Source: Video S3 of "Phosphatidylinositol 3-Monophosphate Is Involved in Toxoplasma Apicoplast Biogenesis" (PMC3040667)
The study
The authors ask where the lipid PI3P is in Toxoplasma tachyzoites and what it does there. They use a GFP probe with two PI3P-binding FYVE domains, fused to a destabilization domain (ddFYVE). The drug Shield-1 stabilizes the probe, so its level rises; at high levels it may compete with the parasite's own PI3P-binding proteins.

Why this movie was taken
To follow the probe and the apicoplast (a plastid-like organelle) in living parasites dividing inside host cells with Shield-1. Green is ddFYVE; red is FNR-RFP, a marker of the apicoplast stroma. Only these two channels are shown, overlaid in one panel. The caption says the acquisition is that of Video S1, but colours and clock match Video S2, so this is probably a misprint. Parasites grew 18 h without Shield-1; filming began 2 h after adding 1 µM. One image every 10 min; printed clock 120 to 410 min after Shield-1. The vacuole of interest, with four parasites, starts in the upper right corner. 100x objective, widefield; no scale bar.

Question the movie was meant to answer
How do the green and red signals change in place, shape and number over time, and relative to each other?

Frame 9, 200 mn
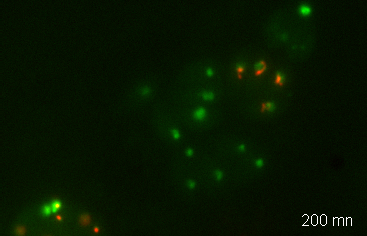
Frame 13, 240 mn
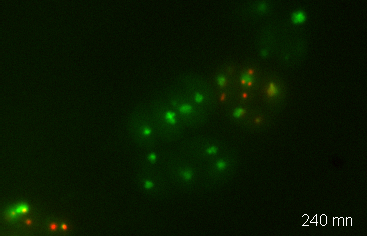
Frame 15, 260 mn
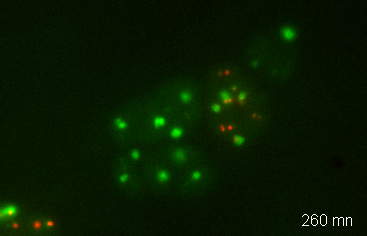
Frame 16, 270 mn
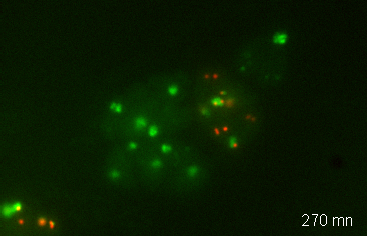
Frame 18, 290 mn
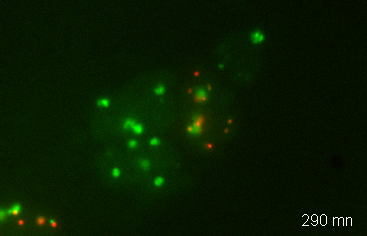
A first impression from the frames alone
Each plastid may split into three: two daughter pieces plus one piece held by the PI3P-rich compartment. Seen: around 200 min, plastids have forked or hooked arms pointing away from the ddFYVE patch. At 240-270 min, FNR-RFP pairs lie clear of ddFYVE while other stromal spots stay on it. By 310 min there are three outer pairs, a haze that may be a fourth, and about four spots in the central ddFYVE mass. Inference: four mothers with three pieces each would fit a Y-shaped plastid whose two arms are cut off for the daughters while the stem stays on the PI3P domain. This is more ordered than random fragmentation. It would make the PI3P-rich membrane an anchor that places a second, abnormal cut.

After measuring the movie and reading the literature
Dividing parasite plastids leave extra pieces behind
In one filmed group of four dividing parasites carrying a lipid probe, the plastids gave seven small pieces that went to daughters while about half of the plastid signal stayed in probe-rich patches and ended as leftovers; the pieces were not a regular three per plastid, and the authors already describe the pattern.

What cannot be tested comes first. This is one vacuole of four mothers in one division, in single-plane images every 10 min. There is no scission marker, z-stack or FNR movie without Shield-1, so whether PI3P membrane anchors the plastid, places a cut, or is the cause stays open.

Toxoplasma has one apicoplast, which lengthens, bends into a V or U and is cut so that each daughter gets one. The reader proposed a cut into three: two daughter pieces and one stem held by the PI3P-rich compartment.

The basic event is real. At 180-200 min the plastids are hooked, forked or ring-shaped and touch their ddFYVE patches. Twelve red objects are found in 4 of 4 frames from 250 to 280 min, stable at low thresholds for three filter sizes. Seven are outer and five lie with the patches, though this split depends on the green threshold after 250 min. By 310 min seven are outer and four are in the central mass. Green does not bleed into red. About half of the stromal signal, 0.46-0.57 over tested settings, is on the patches; an earlier estimate of over half did not hold.

The three-way rule is not supported. Twelve over four mothers looks like three each, but only 1 of 4 mothers securely shows three. M2 shows four inside its phase outline, two of them on its patch, with red falling to patch background between outer and inner spots. M3 and M4 share three outer and two central objects and cannot be separated. Two of the three outer pairs are probably not sisters but one spot from each neighbouring mother. The suspected fourth pair is a single blurring spot.

In a second FNR vacuole, one cell looks like a Y with its stem at the ddFYVE mass, while a nearby cell has little stroma on its patch. The Y may occur, but not as a rule. Video S2 is the same acquisition and Video S1 lacks a plastid marker, so nothing repeats independently.

The paper reports the essence. Its caption counts seven daughter spots, one out of focus, an eighth lost, and extra FNR going with GFP to the residual body; Fig. 2B prints the four-spot mother. The other main figures do not count pieces. Branched plastids are normal during elongation, and residual-body plastids also follow ATG18 loss.

I conclude that segregation was incomplete here, with a variable number of retained pieces. New, and minor, are the per-mother count and the rough retained share.

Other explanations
1. Ordered three-way cut with the stem held by the PI3P domain (the reader's idea): about 10% as a rule. For: total of 12; M1 fits; the lower-left cell at 120 min looks Y-shaped with its stem at the ddFYVE mass. Against: M2 has four pieces; 3 outer + 2 central in M3/M4; no clear Y at 180-200 min here.
2. At least one central spot still bridged, or lying in a daughter above or below, before 290 min: about 20%. For: widefield would miss dim bridges; one streak is seen elsewhere. Against: M2 profiles fall to patch background; spots later ride with the residual mass.
3. Newly made or mis-sorted FNR-RFP in vesicles: about 10%. For: ddFYVE makes lucent vesicles with plastid membrane proteins accumulate, also in the residual body. Against: plastid DNA is found in residual bodies at 18 h. Spot brightness does not decide it.
4. Ordinary division in this line, unrelated to Shield-1: about 15%; the movies cannot test it. Against: the paper gives 1% loss in mock-treated against 15.5% in treated parasites; loss is not the same as retained pieces.
5. Bleed-through or noise: under 2%.

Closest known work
Nearest: PMC3040667 (source; passages read): same vacuole, seven daughter spots plus extra FNR with ddFYVE in the residual body. Left as new: only a per-mother count (3, 4, and 5 shared by two) and a rough retained share of about half.
PMC10653800 (opened): normal elongating plastids show linear, U-shaped and branched forms needing MyoF and actin, so forks need no PI3P defect. No ddFYVE.
PMC5666157 (opened): loss of the PI3P effector ATG18 leaves plastids lost or in the residual body; fixed cells, no piece count.
PMC9624415 (opened): VPS15 loss lowers PI3P; FYVE probe used as a 30-min readout; no piece count.
PMC13639030 (opened): APP1 anchors plastid to centrosome; calls the PI3P-related effect on inheritance largely indirect, against a PI3P anchor.
PMC8406264 (opened): review, DrpA in plastid fission.
PMC8113025 (opened): gyrase or Prex loss gives plastid loss; different event.

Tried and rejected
Sister-pair reading of the outer pairs: rejected for M1 and M2. Haze as a fourth pair: one spot. Bleed-through: none measurable. Bridge in M2: none seen, limited by widefield. My own 'over half retained': withdrawn, 0.46-0.57. My own argument from similar spot brightness against vesicles: withdrawn, as focus and clipping differ. Strict three per mother: fails in M2, open in M3 and M4. Frame 1 has a clipped display scale, so absence of red there is weak. Two guessed PMC ids were wrong or closed.

